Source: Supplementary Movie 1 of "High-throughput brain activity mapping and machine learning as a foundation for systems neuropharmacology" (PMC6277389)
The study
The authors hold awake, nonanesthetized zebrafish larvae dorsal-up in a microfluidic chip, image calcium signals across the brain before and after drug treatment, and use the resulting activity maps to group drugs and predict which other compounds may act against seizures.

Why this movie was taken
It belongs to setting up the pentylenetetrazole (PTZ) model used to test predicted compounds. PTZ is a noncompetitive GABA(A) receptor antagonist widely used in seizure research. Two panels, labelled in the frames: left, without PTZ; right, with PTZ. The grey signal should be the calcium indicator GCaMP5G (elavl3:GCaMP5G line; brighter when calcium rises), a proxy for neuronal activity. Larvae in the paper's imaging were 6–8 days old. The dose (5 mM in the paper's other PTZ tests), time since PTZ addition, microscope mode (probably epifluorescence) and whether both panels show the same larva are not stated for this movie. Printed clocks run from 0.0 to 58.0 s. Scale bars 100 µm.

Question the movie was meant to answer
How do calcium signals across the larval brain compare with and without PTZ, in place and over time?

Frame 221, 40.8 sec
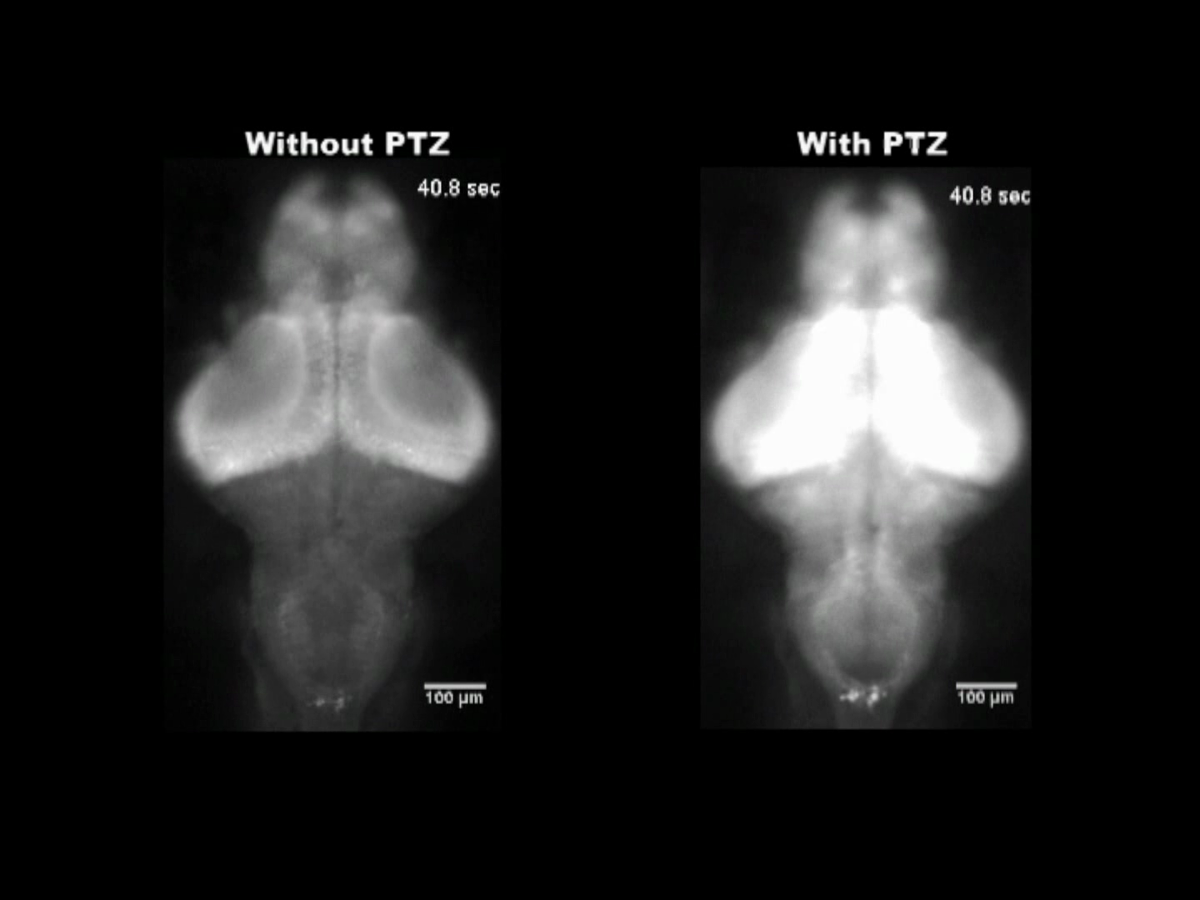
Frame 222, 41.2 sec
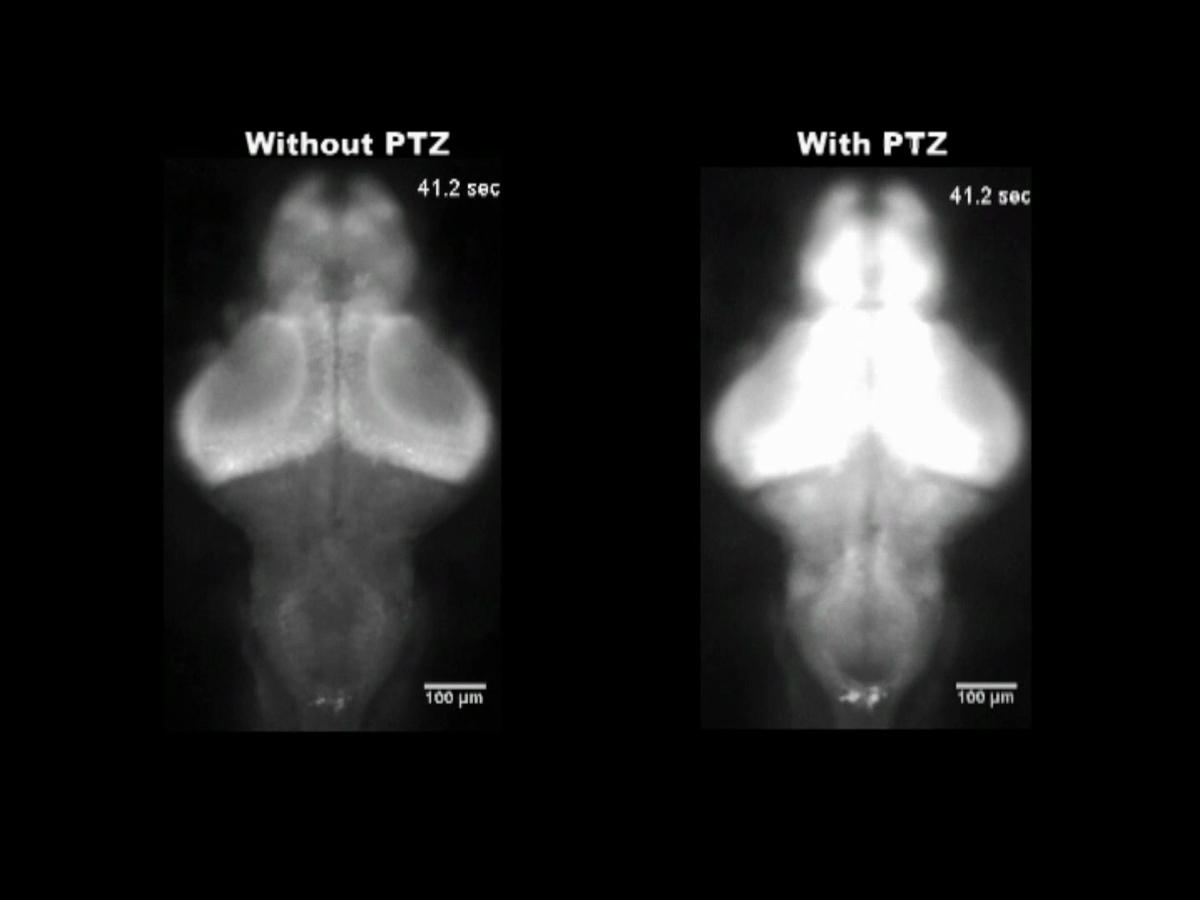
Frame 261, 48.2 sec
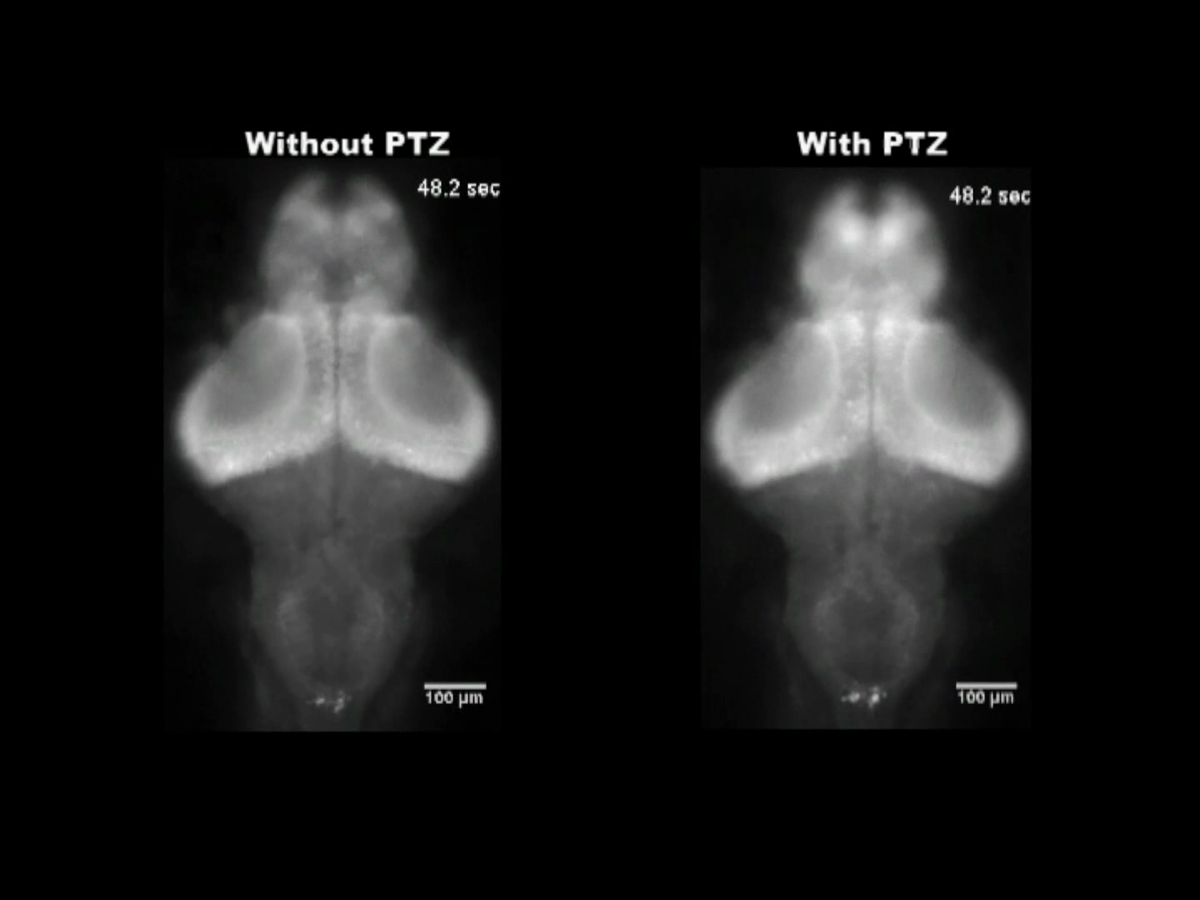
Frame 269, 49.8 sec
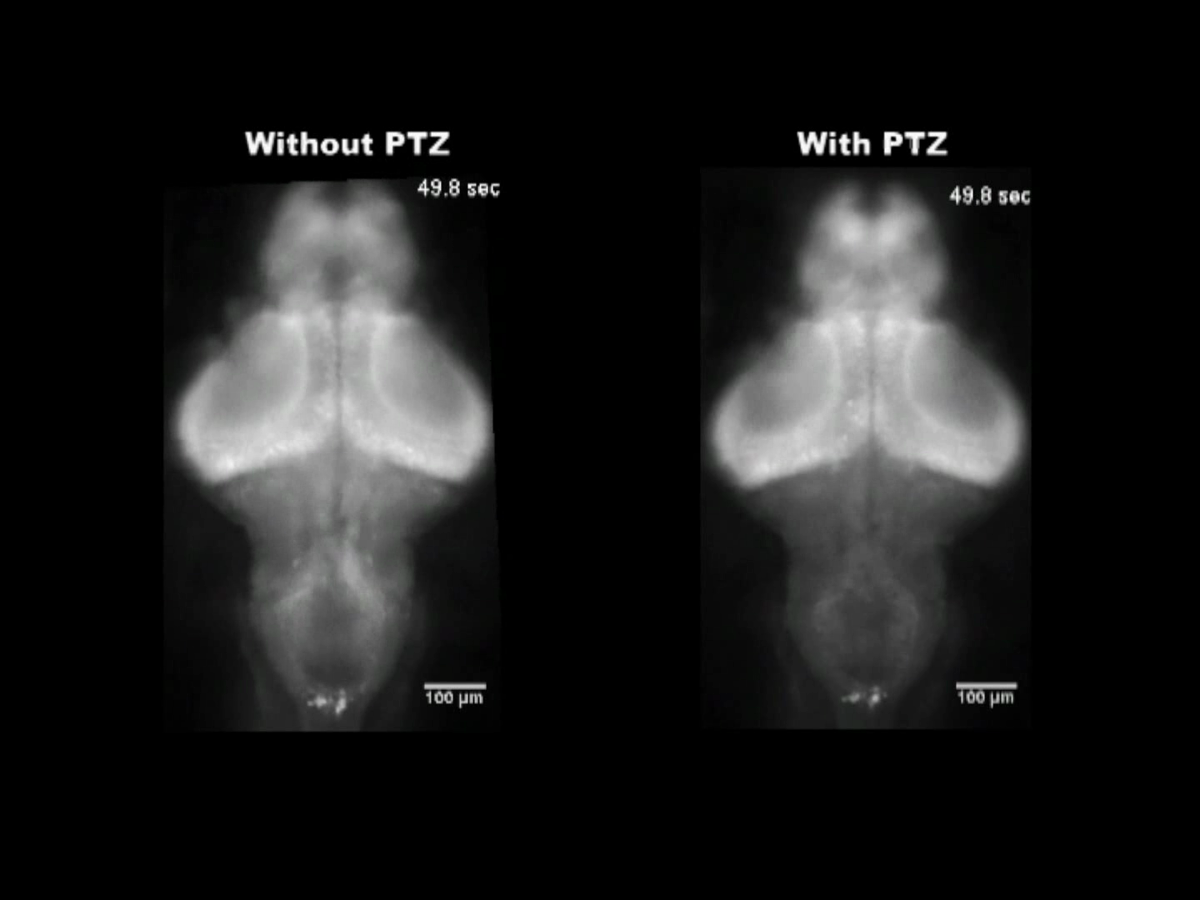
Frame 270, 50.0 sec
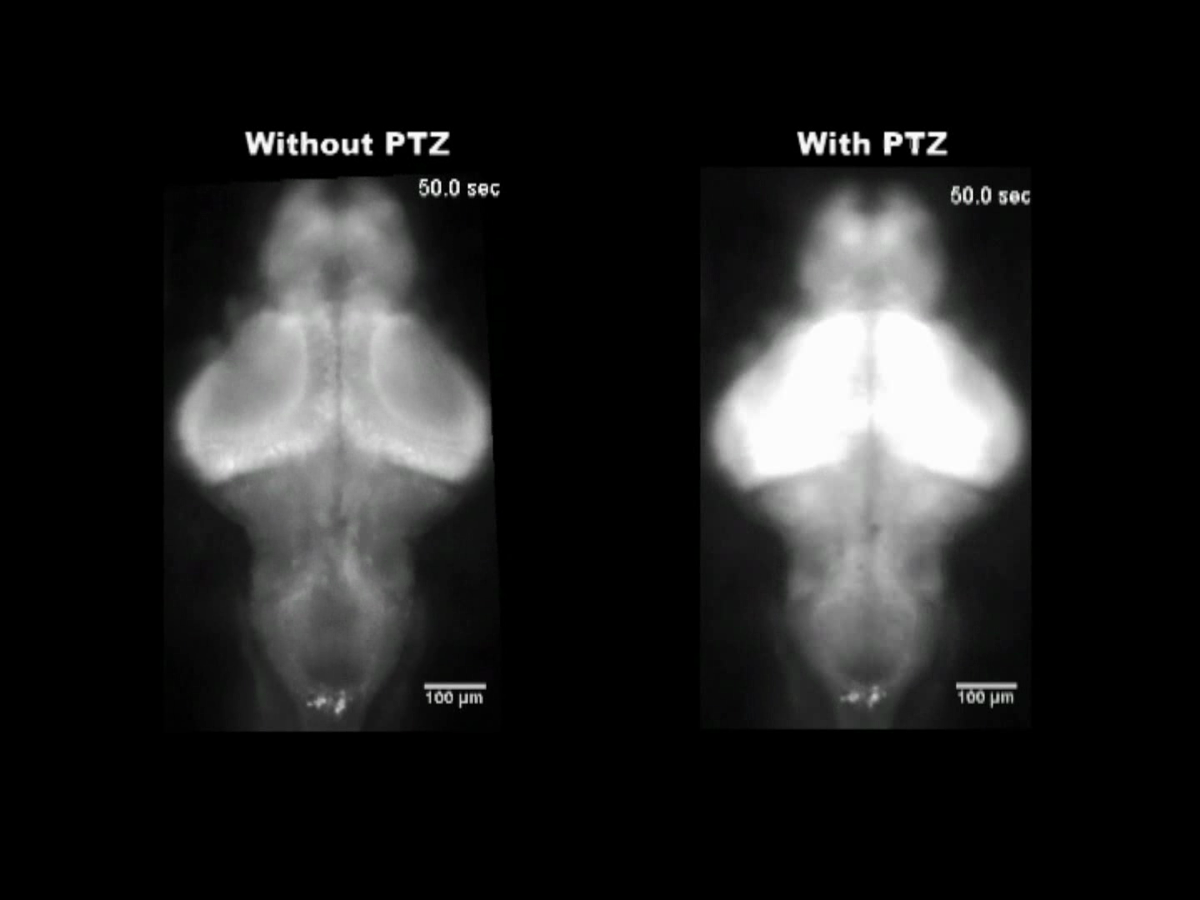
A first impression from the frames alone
The forebrain is taken over seconds after the tectum, in only one of five discharges. Seen: tectum and hindbrain generalize at 38.6 s, but inner and posterior telencephalon saturate only at 41.2 s. The signal then spreads forward, and the front patches are the last tissue to recover (still raised at 48.2 s). The other four discharges give only modest forebrain rises. Known: axonal conduction across a larval brain takes far less than 2.6 s. Inference: the telencephalon probably has its own disinhibited circuit and threshold, and acts as a second seizure compartment that usually stays out. The outer tectal neuropil hardly changes at takeover, which argues against scattered light, lamp change or a simple focus shift. The displayed clock skips 41.0 s, so the exact onset is not sampled.

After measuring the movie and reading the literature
Forebrain joins only one of five seizure bursts
In one drug-treated zebrafish larva, five seizure-like bursts swept the middle and rear brain, but the forebrain fired at full strength in only one of them, about two and a half seconds late, and mostly stayed bright after the rest had largely faded.

What cannot be tested comes first: this is one takeover, in one of five discharges, in one larva, and the only other movie is behavioural. Cause and mechanism are therefore open.

Pentylenetetrazole weakens inhibition, and the treated larva shows five abrupt discharges in 58 s. In all five, tectum, cerebellum and hindbrain light up within about one displayed frame, and the forebrain brightens moderately. Only in the fourth does more follow. Posterior brain ignites at 38.6 s, the forebrain sits on a plateau for about two seconds, and it jumps at 41.2 s, the largest forebrain step in the movie; nearly half its area eventually clips, against none in the other four.

The jump is not optical. Lateral tectum is falling at that moment and cerebellum is nearly flat; fiducial spots move less than a pixel and forebrain detail sharpens. The start is focal: the right olfactory lobe climbs from about 39.7 s, paired posterior spots brighten at 40.8 s, then everything joins. The spots may be habenulae or posterior telencephalon. Forward spread amounts to about one frame. The telencephalon recovers last, although it started later and the olfactory lobes recover sooner.

Recruitment does not follow the strength of the posterior discharge: the second was as strong and failed. In the one discharge after takeover, the forebrain step is a third of normal while cerebellum, hindbrain and lateral tectum keep over 90%. Neither display gamma nor grey level accounts for this, though a still-falling baseline and residual calcium may contribute. I infer a local threshold and brief after-depression. Against a clean all-or-none reading, the modest rises in the other discharges partly share the takeover's pattern. A coincidental forebrain burst also remains possible.

The source paper uses the movie only to show that the model works. Fig. 6f gives one trace per larva and a time-averaged map; the supplement has no regional timing.

The general biology is known. Diaz Verdugo and colleagues, the nearest paper, found the telencephalon recruited only in generalized seizures and always late. Others found rostral brain least sensitive and separable from caudal brain, and telencephalon partly uncoupled at low dose. Liu and Baraban reported the reverse order. What I did not find in print is a larva whose forebrain fully joins one discharge and not its neighbours, with a focal start and a weakened next response. It is a clear case of a known kind with a small new element.

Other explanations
1. Coincidence: an independent forebrain event happening to fall in discharge 4. About 20%; not excludable with 1 event. Telencephalic activity uncoupled from the hindbrain is known (PMC5465210).

2. A diffuse or slow signal (potassium, glutamate, glia) from behind lowering the threshold: about 20% as a contributor. A steadily advancing front is not seen; the right olfactory lobe and paired spots lead.

3. Scattered tectal light: rejected for the takeover, about 3% (neuropil falls, background only 13 to 16, detail sharpens). It may supply part of the modest onset rises: flanking background also rises at each onset, and forebrain detail drops at several. But scatter alone does not explain the discharge 5 step falling to 0.33 when background steps held at 0.75-0.81.

4. Focus shift or tilt: about 3%. Fiducial shift under 1 px, focal start, and the forebrain fades over several seconds as after the other discharges.

5. Lamp, gain or display change: about 1%; the rest of the panel does not follow.

6. Splice: about 1%. Frames repeat about every sixth and 41.0 s is skipped, but posterior traces run through smoothly.

7. Sensory or olfactory trigger, since the right olfactory lobe leads: untested.

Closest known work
NEAREST: PMC6707163 (Diaz Verdugo 2019; opened at passages). Same: elavl3 GCaMP larvae, PTZ; telencephalon "recruited only during generalized seizures and always with a significant delay", midbrain earlier. Left as new here: within one larva the forebrain fully joins 1 of 5 discharges, with a focal start and a weaker next response. Its Supplementary Fig. 2 with the delays was not seen, so such cases may exist there.

PMC9139036 (2022; opened at passages): telencephalon and habenulae least affected by PTZ; after the ictal phase a rostral and a caudal group separate. No per-discharge timing in the passages read.

PMC5465210 (Turrini 2017; opened at passages): wide-field GCaMP6s; telencephalon-medulla correlation 0.35, 0.61, 0.89 at 0, 1, 15 mM PTZ. Nearest precedent for partial coupling; narrows the novelty.

PMC6424556 (Liu and Baraban 2019; opened): opposite order, anterior to posterior, 30 events in 7 fish, different line.

PMC9514119 (opened at passages): hindbrain-to-forebrain spread over seconds, about 40 µm/s, in light-triggered eaat2a mutants. A multi-second forebrain lag is thus already in print, as a travelling order.

PMC7829467 (opened at passages): telencephalon less active at 10 and 20 mM PTZ than at lower doses, olfactory bulb less active at all doses.

PMC6124808 (opened at passages): regions listed contain no forebrain.

PMC4844923 (abstract only): olfactory bulb input to the right habenula; a lead only.

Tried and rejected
Rejected as causes of takeover: scattered light, lamp change, focus shift, splicing, and a larger posterior discharge. Display compression as the cause of the weak fifth forebrain step: rejected by gamma and matched-level tests.

Weakened: a slow wave crossing the forebrain (only a one-frame back-to-front bias); "last to recover" (later start, clipping, olfactory lobes recover earlier); right olfactory rises as failed takeovers (clear in discharge 1, weak in 3, absent in 2 and 5).

Failed runs: missing module; first no-PTZ box missed the brain and was redone.

